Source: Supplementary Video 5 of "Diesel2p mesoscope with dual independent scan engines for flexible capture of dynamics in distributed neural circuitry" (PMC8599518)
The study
The authors build a large field-of-view two-photon microscope whose two laser beams are steered by separate scan engines, and test it by calcium imaging of neurons in the brains of awake mice.

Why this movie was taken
It is one of several test recordings of flexible scanning. Transgenic mice express the calcium sensor GCaMP6s in excitatory neurons (grey, brighter when calcium rises), viewed through a cranial window. Left panel, Pathway 01: 250 x 250 µm, 256 x 256 pixels, 60 frames/s, scale bar 50 µm. Right panel, Pathway 02: 750 x 750 µm, 1024 x 1024 pixels, 15 frames/s, scale bar 150 µm. Both are at 262 µm depth and recorded at the same time; the Pathway 01 field is set to lie inside the Pathway 02 field, but is not outlined there. Labels say display is 5x real time; no clock is printed.

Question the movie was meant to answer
What neuronal calcium signals can be seen in each panel when two overlapping regions are scanned at once with different settings?

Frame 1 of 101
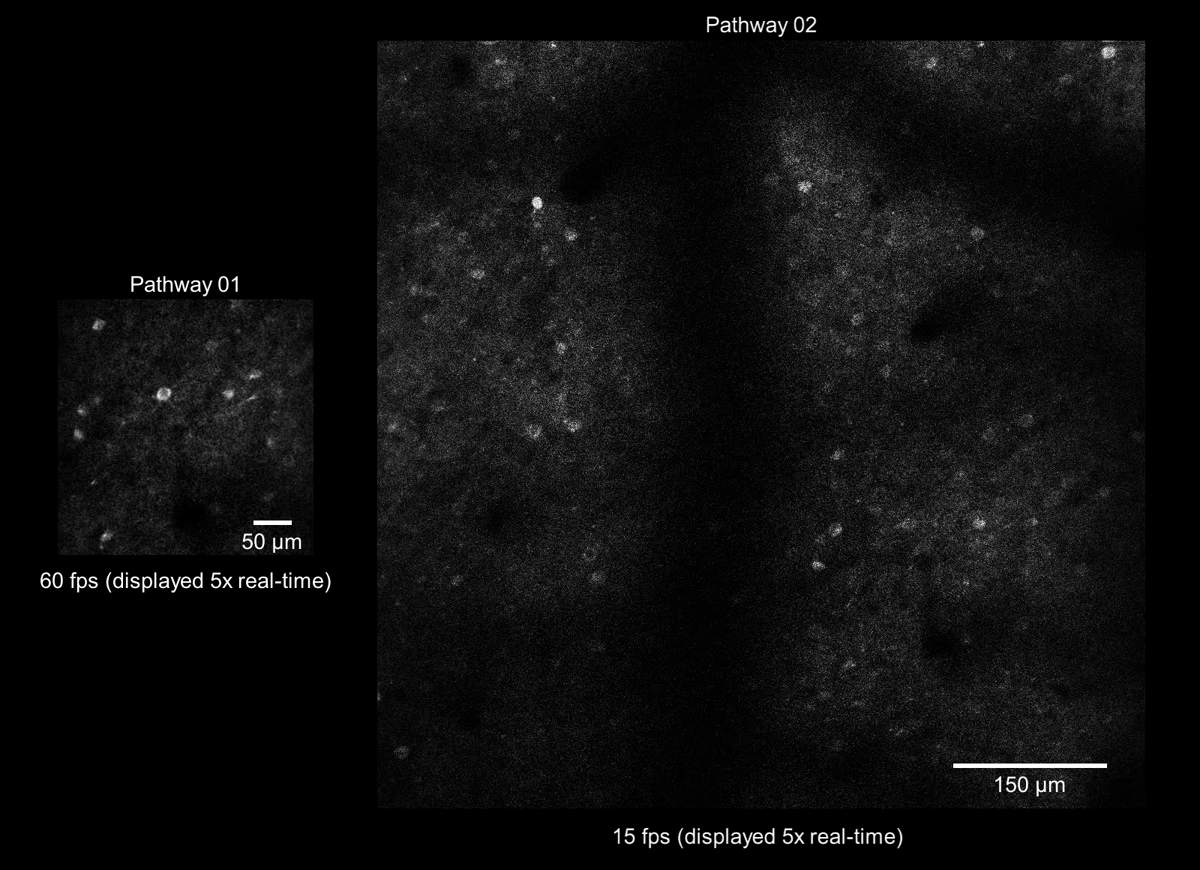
This is a flat slice through the cortex of an awake mouse, 262 µm down and so probably in layer 2/3, where excitatory neurons sit in a dense felt of dendrites and axons, the neuropil. When one of these neurons spikes, voltage-gated channels let calcium into the soma and GCaMP6s brightens. In other work this sensor rises over a few hundred milliseconds or less and fades over about a second, so closely spaced spikes merge into one slow transient. The experiment asks whether such transients can be followed in a small patch and in the larger territory around it at once.

At this moment activity looks sparse. Around ten somata stand out in the small field and a few dozen in the large one, while most neurons presumably sit near baseline, hidden in the faint neuropil glow. Several somata are rings, as expected when the sensor fills cytoplasm but is kept out of the nucleus. One very bright, evenly filled soma in the large field may be strongly active, or may be overexpressing sensor that has entered its nucleus; one frame cannot tell. The broad, soft-edged dark band that branches is probably the shadow of surface blood vessels absorbing light, not silent tissue, and the small dark ovals are probably vessels near this depth.

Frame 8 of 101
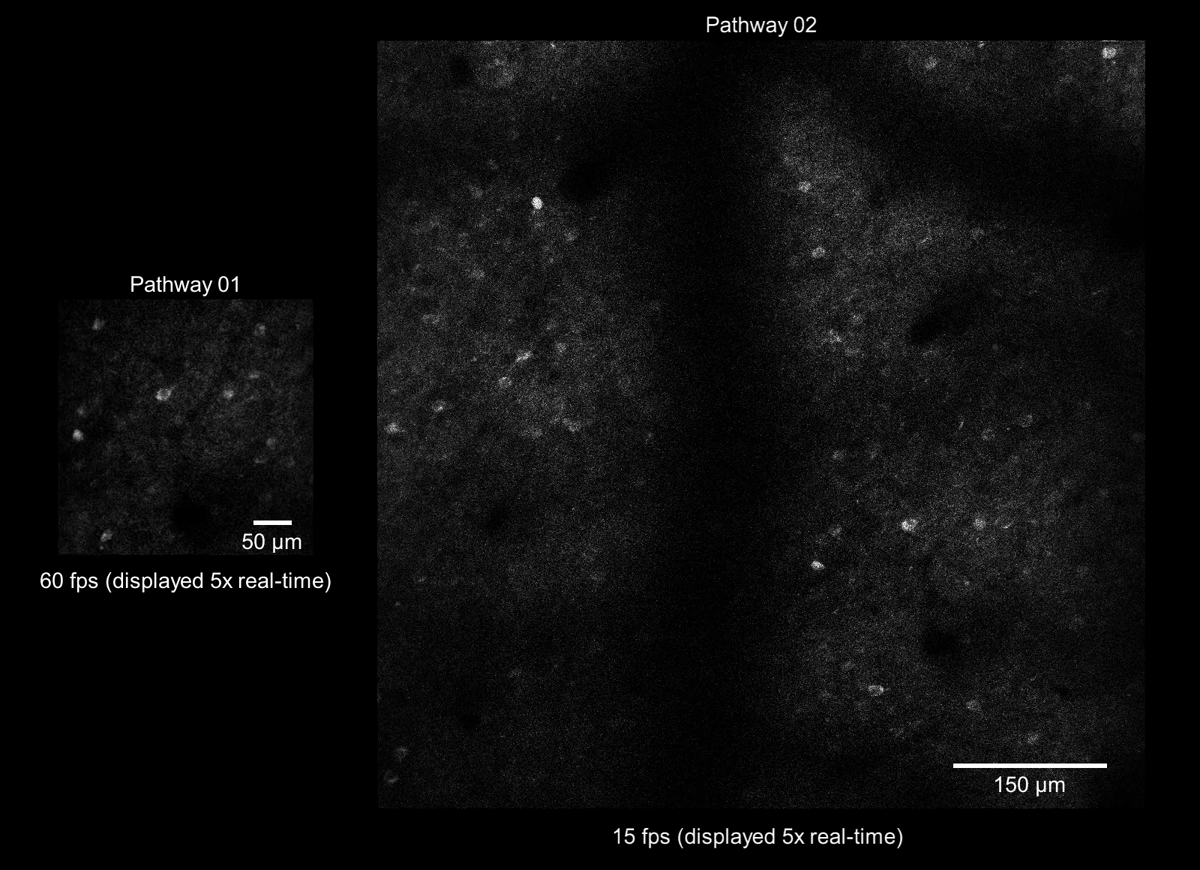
Different neurons take over the activity: some end their calcium transients as others begin, with no wave sweeping the tissue. In the large field, several somata brighten at different moments on both sides of the vascular shadow, while others that were bright fade toward the neuropil. These are probably separate spike bursts followed by calcium extrusion and buffering. The evenly filled, very bright soma hardly changes, which favours sensor overexpression with nuclear filling, though sustained firing is not excluded.

In the small field, the brightest ring-shaped soma and a neighbouring thin process dim, and another soma appears late. The arrangement of somata around a vessel shadow suggests that this patch lies in the large field, on the side of the shadow away from the very bright soma. The matching ring-shaped soma there is faint at first and brightens a little later, so the panels may be slightly offset in display or averaging; one cell cannot be both fading and rising.

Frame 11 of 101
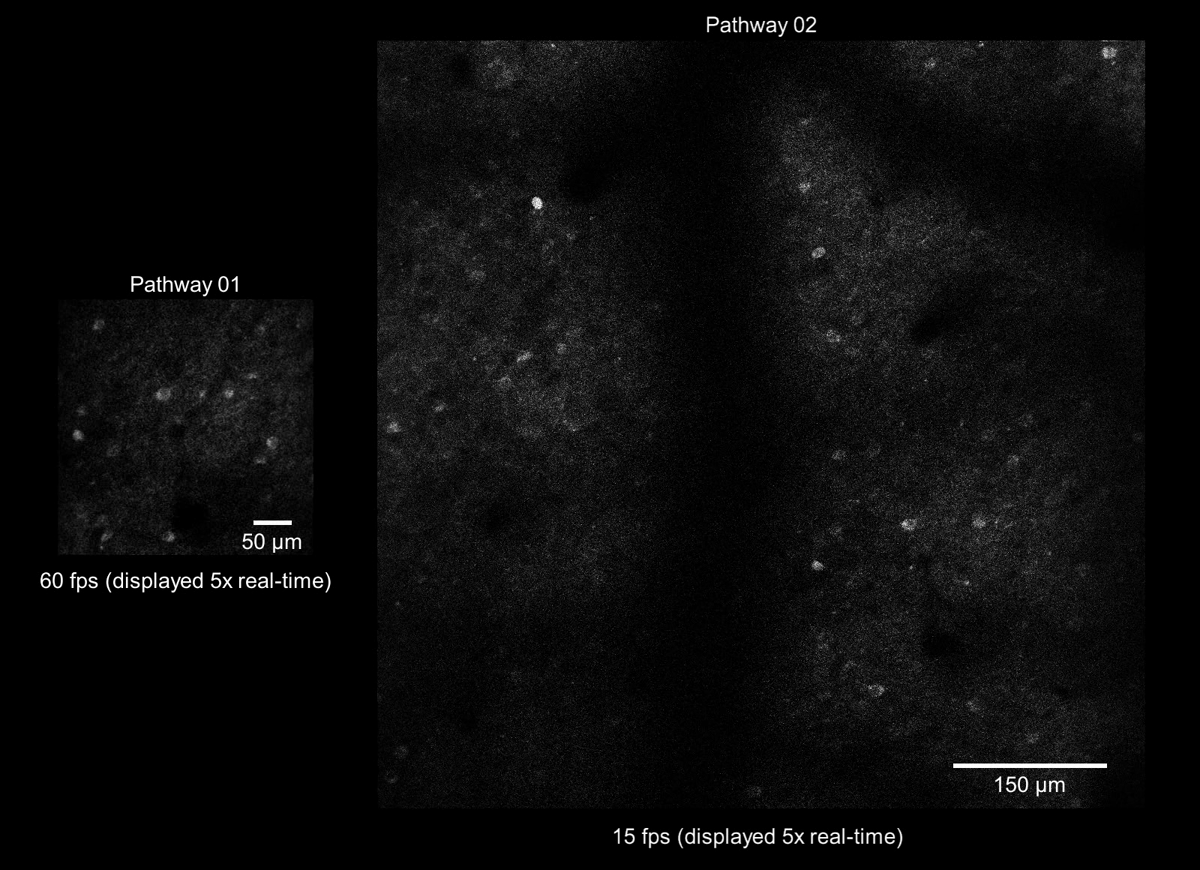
Two neurons in the small field begin calcium transients while its ring-shaped soma returns toward baseline, so activity keeps passing between scattered cells. A soma beside the vessel shadow emerges from the neuropil first and stays lit, and one farther from the vessel then brightens. These are probably separate spike bursts, because the neighbouring somata do not rise with them. The ring-shaped soma fades over several frames, as expected while pumps and buffers lower its calcium and GCaMP6s slowly releases what it bound.

In the large field, a soma across the vascular shadow from the very bright cell strengthens, while one of a close pair on the other side fades.

The apparent match to the ring-shaped soma now dims in both panels, which supports the proposed overlap. The two newly active cells have no clear counterparts in the large field, so a display offset, or lower sensitivity there, remains possible.

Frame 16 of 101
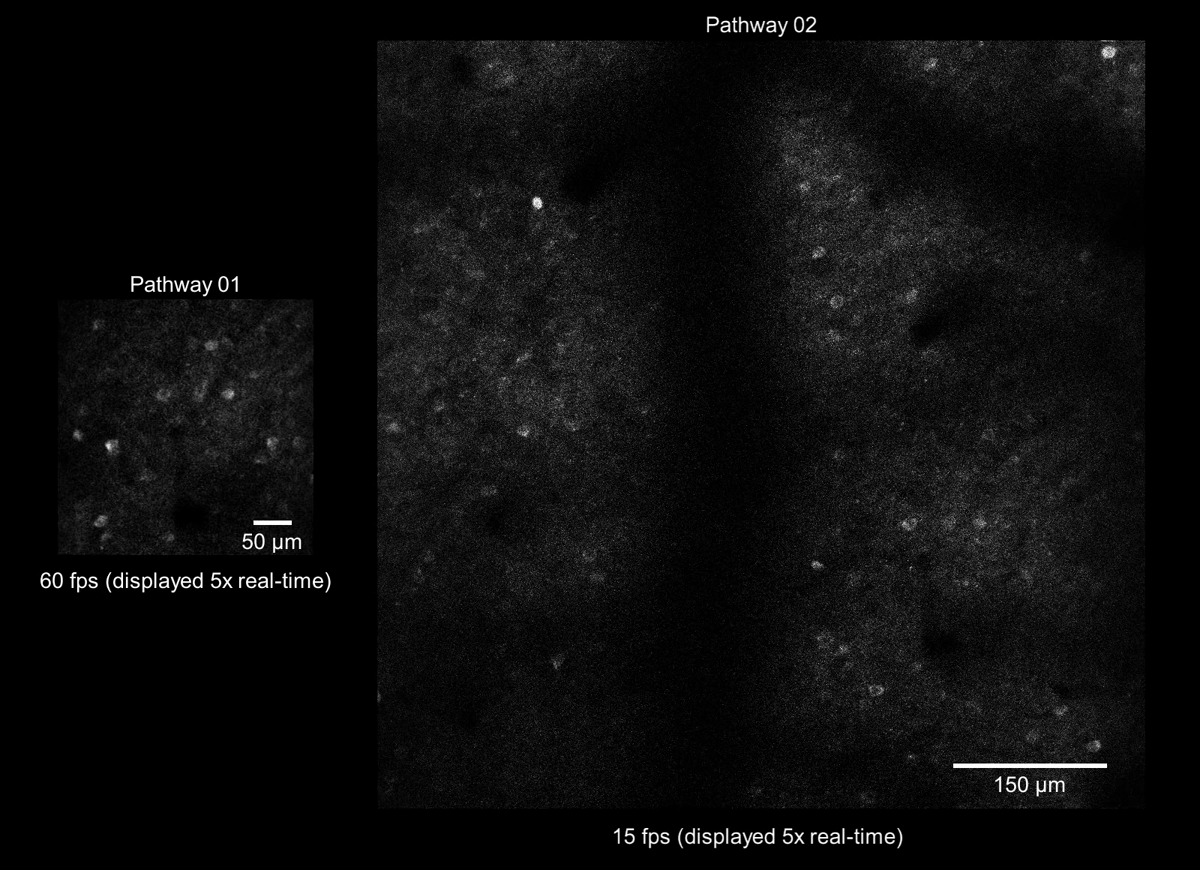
The small patch hands its activity to a new set of neurons, which light up one after another. First a soma near its edge rises out of the neuropil. Then two more rise almost together, one of them becoming the brightest cell there, while the ring-shaped soma and the one beside the vessel shadow fade. With neurons between them staying dim, these are probably separate spike bursts, perhaps sharing some input. A slanted process brightens below one of the new somata and points toward it, so it may be that cell's dendrite, but the connection is not visible.

In the large field, two somata near a small dark vessel and several elsewhere, across the vascular shadow and toward the far corner, also brighten while others dim.

Several steadier somata and the vessel line up between panels, strengthening the overlap. The two latest cells still lack clear counterparts: a display offset would make these appear later, whereas slightly different focal depths could hide them.

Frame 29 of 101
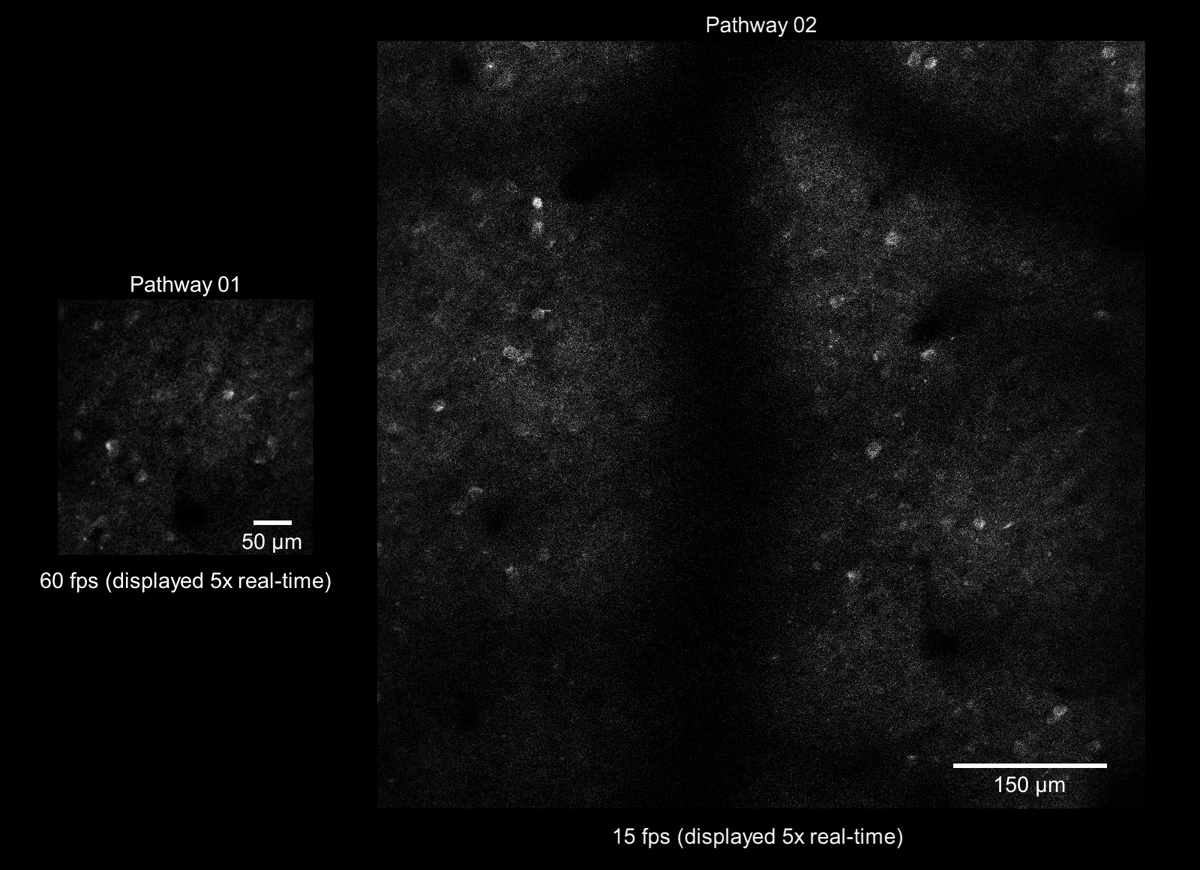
The small patch partly quietens as several neurons end their calcium transients, probably because spiking has stopped and pumps are clearing the calcium. The soma above the slanted process fades fully, and the patch's brightest soma declines, recovers once and stays bright. Recruitment has not stopped: a soma below the fading one lights up for several frames early on, the central soma strengthens to a peak near the middle of the interval, and another soma appears near the vessel shadow at the end.

The large territory recruits other neurons meanwhile. A soma next to the steadily bright cell rises and stays lit, another nearer the edge brightens then weakens, and late in the interval several somata light up almost together on both sides of the vascular shadow. Shared input could align them, but one near-coincidence does not show it; dim neighbours still argue against a spreading wave.

The two small-field cells that lacked counterparts now have them: somata at matching positions brighten in the large field two to three displayed frames later. A thin process beside the patch's central soma follows with the same lag. This favours a display offset over a focal-depth difference; a real conduction delay cannot explain one cell appearing twice.

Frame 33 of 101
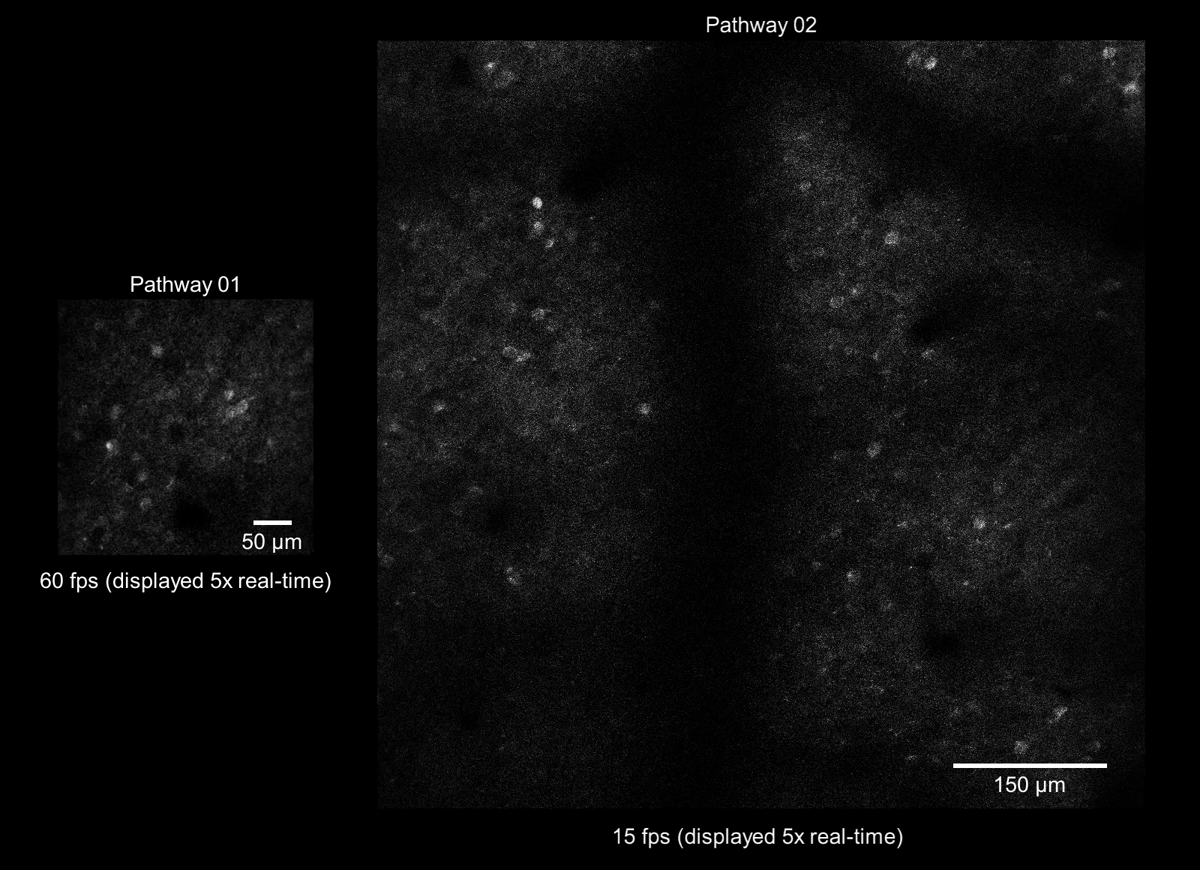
The small patch's lull ends as a new group of neurons starts calcium transients within a few displayed frames. Tissue touching the persistently lit central soma rises first and becomes an irregular bright cluster, probably one or two adjoining somata, perhaps with part of a dendrite. A soma on the far side of the patch and another near the vessel shadow then emerge almost together. Shared input could explain this timing, but most cells between them stay dim, so a spreading wave is unlikely. Meanwhile the ringed soma near the patch's edge fades and the thin process beside the central soma disappears, as expected when calcium is cleared.

In the large field, a soma at the edge of the vascular shadow, on the very bright cell's side, rises and stays lit, while several others dim. The patch's new cluster and far soma have no bright counterparts there yet. If the display offset is real, those cells should light up there later, which makes this a useful test.

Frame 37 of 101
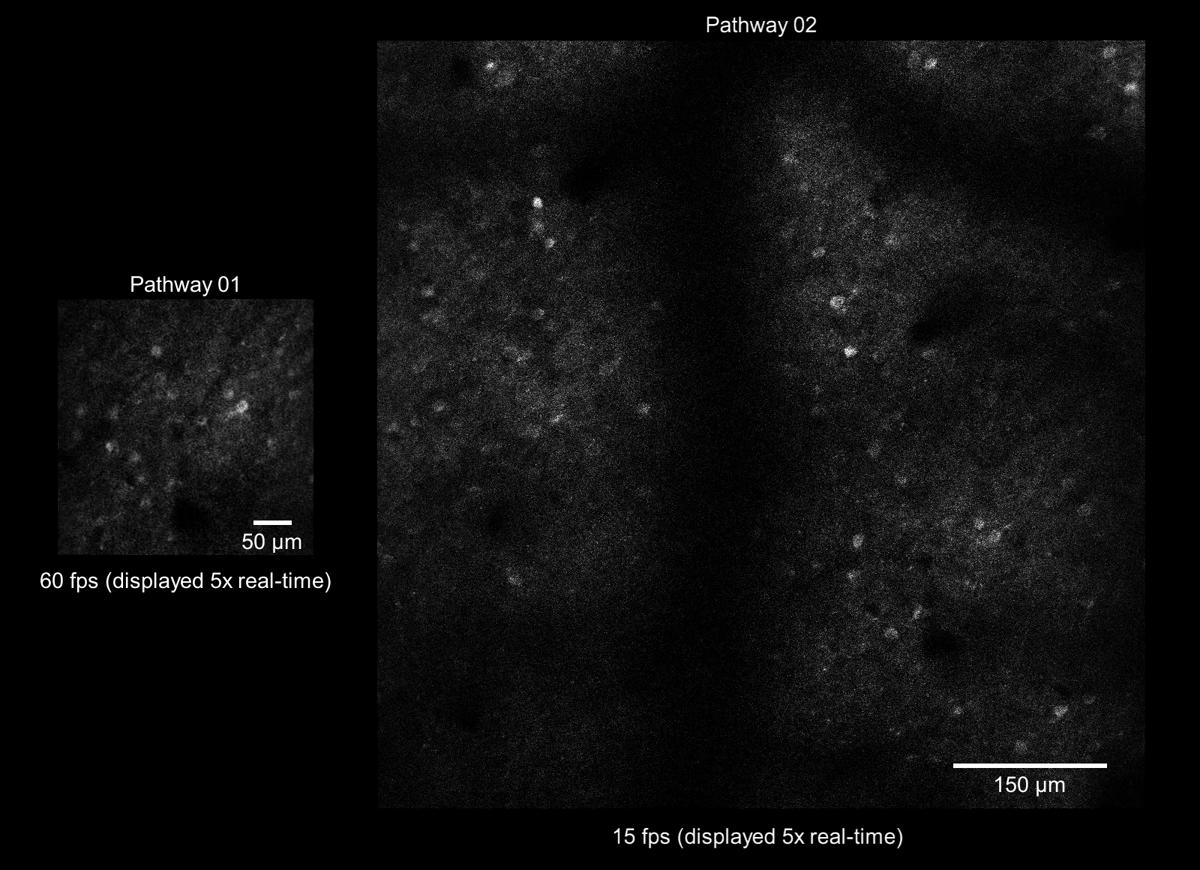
The patch's burst now appears in the large field, so the test set in the last note favours a display offset, here of about three to four displayed frames. The cluster beside the central soma lights up first at the matching place, followed by the soma near the vessel shadow and a soma close to it. The far soma's match rises more weakly, and a cell that is faint in the patch, above the patch's persistently bright far soma, is brighter in the large field. Onset order is therefore roughly kept between panels while relative brightness is not, as small differences in focal depth could produce.

Outside the patch, along the vascular shadow, one soma becomes bright first, then a ring-shaped neighbour strengthens, and a third rises more weakly. These are probably overlapping spike bursts; shared input or local connections are possible, but three cells do not show propagation. Nearby, an earlier active soma fades.

In the patch itself, the burst mostly persists: the far soma stays lit, and the cluster resolves into one compact soma that keeps brightening, probably through further spiking, while the rest of the cluster dims little. Two more somata begin to rise in the last frame.

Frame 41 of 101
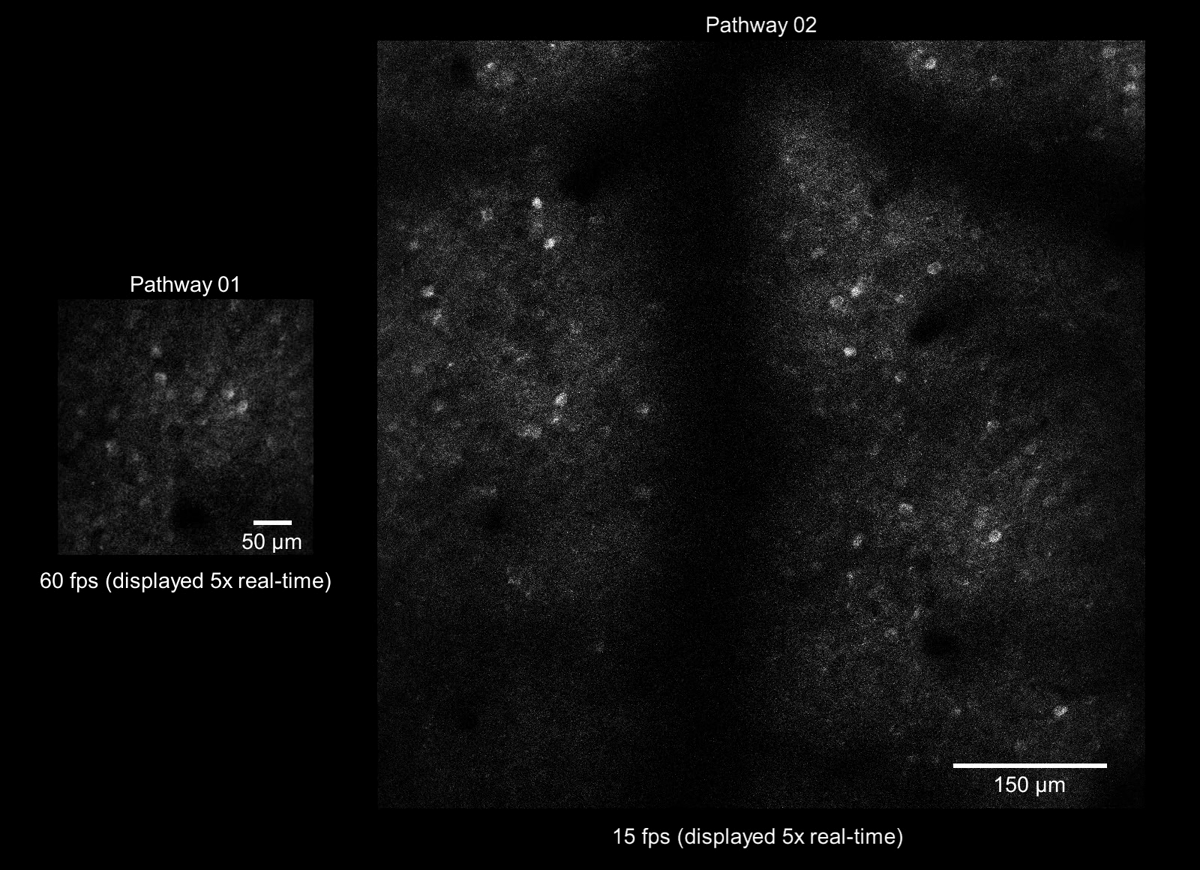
The large territory starts a new round of calcium transients at separate sites, probably as different neurons fire short bursts. On the very bright cell's side, a soma beside a thin bright process lights up and stays lit. On the other side, a ring-shaped soma near the slanted dark vessel rises at about the same time. Later, a small soma touching the fading ring-shaped neuron brightens. These two neighbours rise and fall at different times, so they are probably separate cells with their own spiking rather than one shared signal, although a synaptic link cannot be excluded. The soma next to the very bright cell also strengthens at the end.

In the patch, the compact central soma dims as its calcium is cleared, while a soma beside it and another across the patch brighten. The second of these jumps at frame 38 and appears at the matching place in the large field at frame 41, three displayed frames later. This again fits a display offset, with a lag like that of the previous burst.

